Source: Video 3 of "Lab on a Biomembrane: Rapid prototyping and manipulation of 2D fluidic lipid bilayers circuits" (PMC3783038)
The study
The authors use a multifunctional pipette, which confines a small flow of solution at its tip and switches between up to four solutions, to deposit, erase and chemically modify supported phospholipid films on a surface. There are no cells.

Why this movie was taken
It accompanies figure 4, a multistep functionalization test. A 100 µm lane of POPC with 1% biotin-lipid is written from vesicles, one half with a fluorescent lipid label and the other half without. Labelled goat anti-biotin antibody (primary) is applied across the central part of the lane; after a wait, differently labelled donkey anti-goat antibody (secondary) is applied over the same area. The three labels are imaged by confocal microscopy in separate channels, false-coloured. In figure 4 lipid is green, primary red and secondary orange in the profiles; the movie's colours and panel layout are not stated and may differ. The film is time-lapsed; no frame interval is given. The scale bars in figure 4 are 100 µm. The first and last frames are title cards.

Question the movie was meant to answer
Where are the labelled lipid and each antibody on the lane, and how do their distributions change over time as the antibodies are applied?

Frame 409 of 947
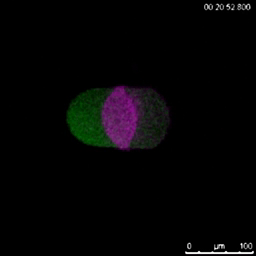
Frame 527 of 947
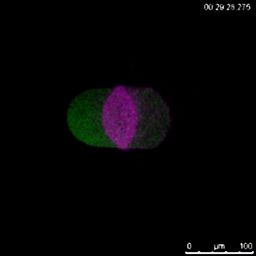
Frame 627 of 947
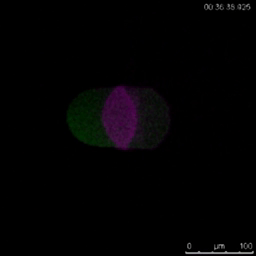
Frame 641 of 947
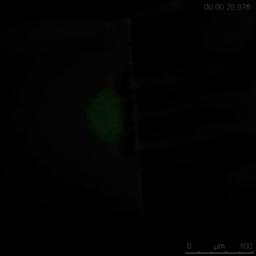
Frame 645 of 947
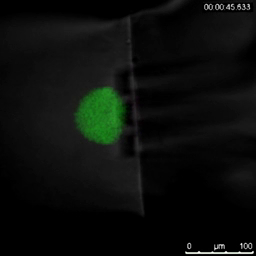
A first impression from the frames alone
Lipid label nearly evens out past the lens in the second lane but not in the first. Seen: in the second run the originally unlabelled end gains lipid label as the labelled half dims, and the two are nearly even by about 19 min. In the first run a roughly twofold difference persists from about 19 to 36 min. Both lanes carry a similar lens, so a lens need not block lipid. Inference: the first lane may contain immobile label such as adhered vesicles, a partial barrier where dense antibody crosslinks many biotin-lipids, or slower lipid generally (1–1.5 against about 4 µm²/s by my estimates). The primary had ten minutes to spread before crosslinking in the first run and only about 20 s in the second, so antibody history could matter.

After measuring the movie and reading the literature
One of two lipid lanes stays slightly uneven
In one of two artificial membrane strips the fluorescent lipid stops evening out while one end is still about a quarter brighter, probably because some lipid is stuck where it was laid down, and the movie's contrast makes this mild imbalance look twofold.

What is missing comes first: nobody bleached these lanes, there is one lane per antibody timing, and my test for a camera pattern was mixed. The cause below is inferred.

Two membrane lanes were written with fluorescent lipid in one half and an antibody lens across the middle. The two antibodies were ten minutes apart in the first lane and followed at once in the second. The first reader saw lipid even out in the second lane but stay twofold uneven in the first.

The difference is there, in 1 of 2 lanes, but its size is mostly display. Displayed green stays near 2 in lane 1 and falls to 1.14 in lane 2. The authors' plots, read by eye, give about 1.3 for lane 1 at 25 min and 1.02 for lane 2 at 20 min. The movie cuts dim lipid to black. After calibration, lane 1's imbalance falls from 0.17 to 0.11-0.12 and stays there for over ten minutes; lane 2's falls to 0.035.

One lipid mobility, about 7 µm²/s, serves both lanes if 11% of lane 1's label is immobile and almost none of lane 2's. That is about twice the paper's 3.63 for a lane without antibody. Uniformly slower lipid fits badly. A barrier fits somewhat worse, with rms 0.0104 against 0.0061 on movie data alone, so in lane 1 it is disfavoured rather than excluded; lane 2's lens shows no hindrance.

Lane 1's labelled half is also brighter at the bottom than the top, which freely mobile lipid would erase within minutes. A similar gradient appears before any antibody. Stuck label would explain it, but so might optics. The gap grows by about a fifth, the lens shares it, and two of three early comparisons match the camera better than the lane. Against optics, lane 2's labelled half is flat at nearly the same place. I therefore lower stuck label to about 60%, with an optical tilt at about 20%.

Energy transfer to antibody dye probably takes 3-4% at lane 1's unlabelled end, judged from lane 2.

This is ordinary either way. The supplement reports about 72% mobile label in POPC films, and similar films elsewhere show 70-83% (PMC5521307). The paper plots both end states, does not comment on lane 1's residue, and its averaged ratio (S15) cannot show it. Lane 2 supports its statement that the lens does not hinder lipid.

Seen: the lane difference, its exaggeration, the plateau and the gradient. Untested: stuck label, its identity, and any role of antibody timing.

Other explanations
Optical tilt, uneven illumination or focus drift particular to lane 1: about 20%, raised after a check. For: camera-frame match in 2 of 3 pairs, gradient growing, lens magenta sharing it. Against: lane 2, about 5 pixels away, is flat in its labelled half; lane 1's unlabelled end is nearly flat; the gap does not shrink as the lane dims.
Partial barrier from crosslinked biotin-lipid: about 10%. On the movie alone it fits lane 1 tolerably (rms 0.0104 against 0.0061) with edge permeability about 0.003 of free; with the earlier plotted points rms is 0.020 against 0.009 (slow lens 0.019). It does not give a top-bottom pattern, and lane 2's lens fits with no barrier. A denser lens in lane 1 is conceivable.
Energy transfer to primary antibody in lane 1's unlabelled end: about 6% as main cause. Lane 2's quench curve gives 3-4% loss at that magenta level (26) and 25% at lens level, against a roughly 20% deficit; the magenta black level is unknown. In lane 1 the lens is only 3% dimmer than the unlabelled end (3.55 against 3.67), which saturating transfer would also give.
Display scaling alone: explains the twofold look, not the residual plotted in the paper; about 2%.
Uniformly slower lipid (first reader's 1-1.5 against 4 µm²/s): fits poorly in every version tested; about 2%.
Bleaching: lowers both ends; does not by itself hold an imbalance.

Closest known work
PMC3783038 (source, opened): plots both lanes and separately measures about 28% immobile POPC label; does not connect them.
PMC5521307 (opened in passages) is the nearest other paper: planar bilayers with D about 2 µm²/s and mobile fractions of about 70-83%, down to about 50% with aged extruded vesicles; it says unruptured vesicles raise the immobile fraction. Same phenomenon; no written lanes or antibodies.
PMC4704007 and PMC9316181 (abstracts only): lipid D of 2-3 µm²/s; avidin proteins on biotin bilayers.
Left as new: only the side-by-side reading of two published lanes and the display correction, not a new phenomenon.

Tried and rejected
A first band crossing the lane's lower edge was replaced. Single slow D: rejected. Edge barrier and slow lens: disfavoured, not excluded. Saturating energy transfer: disfavoured by lane 2's convex quench curve. Lane-frame against camera-frame matching: inconclusive. Additive against proportional gradient: weak preference only. Video 2's two-dye film: unusable as a control. Four further or related literature searches found no closer precedent (five in all).

